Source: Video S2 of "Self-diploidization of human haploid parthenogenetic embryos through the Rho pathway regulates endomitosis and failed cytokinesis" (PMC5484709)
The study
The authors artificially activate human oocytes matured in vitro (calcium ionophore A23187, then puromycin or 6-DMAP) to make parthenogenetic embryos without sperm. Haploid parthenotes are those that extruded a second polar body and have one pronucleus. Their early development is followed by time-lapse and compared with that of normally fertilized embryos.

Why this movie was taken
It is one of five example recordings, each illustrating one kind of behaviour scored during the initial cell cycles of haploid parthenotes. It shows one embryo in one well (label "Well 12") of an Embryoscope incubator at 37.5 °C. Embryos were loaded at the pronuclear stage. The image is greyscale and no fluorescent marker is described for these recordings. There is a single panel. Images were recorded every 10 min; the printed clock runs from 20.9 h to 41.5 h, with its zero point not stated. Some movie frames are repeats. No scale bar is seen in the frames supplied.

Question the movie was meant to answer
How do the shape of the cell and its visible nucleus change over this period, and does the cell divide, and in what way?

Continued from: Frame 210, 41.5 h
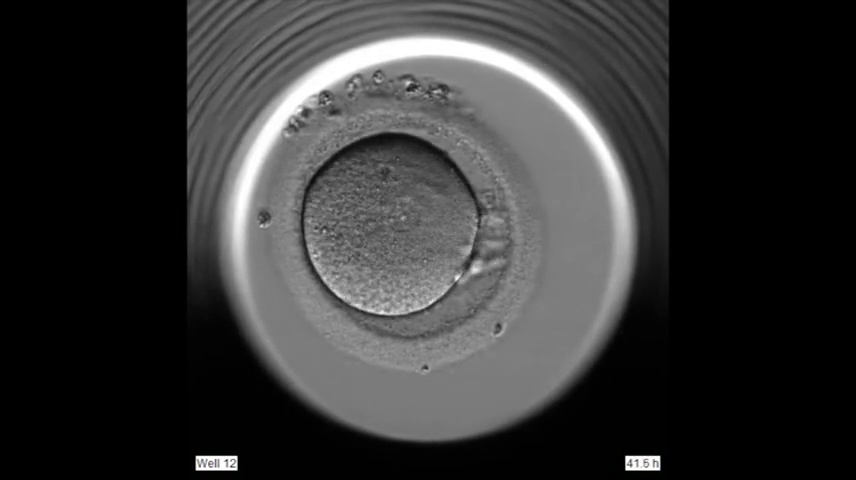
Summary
A human egg activated without sperm must run mitosis and cytokinesis on maternal components alone, without the centrioles that sperm normally bring. Falling and rising CDK1 activity should time the nuclear cycle, while spindle signals through RhoA should position an actomyosin furrow; neither was labelled here. The cell stayed round in probable interphase, with a likely single pronucleus faintly recognisable from about 21.3 h and clear from about 22 to 28.5 h. The pronucleus was lost by 29.0 h, most likely through envelope breakdown, and coarse granules dispersed. The cell became oval at 31.6 h, and a furrow cut in from one side from 32.1 h. It was deepest, about 15% of the cell's width, near 33.0 h, regressed steadily from 33.2 h and had nearly vanished by 34.1 h. A second, much shallower ingression formed on one shoulder, peaked at 34.4-34.6 h and had opened by 35.5 h. The cell rounded by about 37 h, withdrew from the zona at one end by 39.6 h, and was nearly spherical from 41.0 to 41.5 h. Contractility was therefore present, but no furrow was sustained to completion.

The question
The movie answers the shape and division parts clearly, and the nuclear part only partly. The cell goes from sphere (20.9 h) to oval (31.6 h), to a notched, two-lobed form (32.5-33.6 h), and back to one sphere (41.5 h). It does not divide: it furrows at two sites in succession, and both furrows regress, which is the behaviour the study calls failed cytokinesis. A probable pronucleus is visible until 28.5 h and does not return after 29.0 h, which favours envelope breakdown, although breakdown itself is not resolved. No re-formed nucleus can be identified through 41.5 h, so chromosome separation, final nuclear number and ploidy remain unknown. The recording also ends before any later division attempt could be excluded.

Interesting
First, the main furrow never engages the far side: the opposite cortex bulges and recoils with it, and weaker ingressions follow elsewhere. The one-sided start is not itself abnormal, because the study's normally cleaving parthenote also notches first on one side, then cuts through in about half an hour. The cortex here may be contractile but receive weak or shifting spindle cues. I am confident of the shapes, but not of the cause. Live imaging of tubulin, chromatin and active RhoA would test it.

Second, coarse granules are clustered until about 28.5 h, fall to about half as many by 30-31 h, stay sparse while the furrows form and regress, and recover partly from about 37 h and more fully by 41 h. Organelle clustering may follow the cell cycle, which would suggest that mitotic exit proceeded without division. I am moderately sure: structures outside the cell kept constant sharpness, but focus within the cell could still contribute. Focal stacks with organelle dyes and a CDK1 sensor would test it.

Third, the perivitelline bodies emerge where a refractile patch lay from 20.9 h, and that patch held its place while the cell margin moved out and back past it. This favours a polar body lodged there early over fragments shed late, and such a contact might have held the cortex until about 38-39 h. I am fairly confident of the location, but not of the identity. DNA and membrane dyes would identify the bodies, and laser cutting of the contact would test tethering.

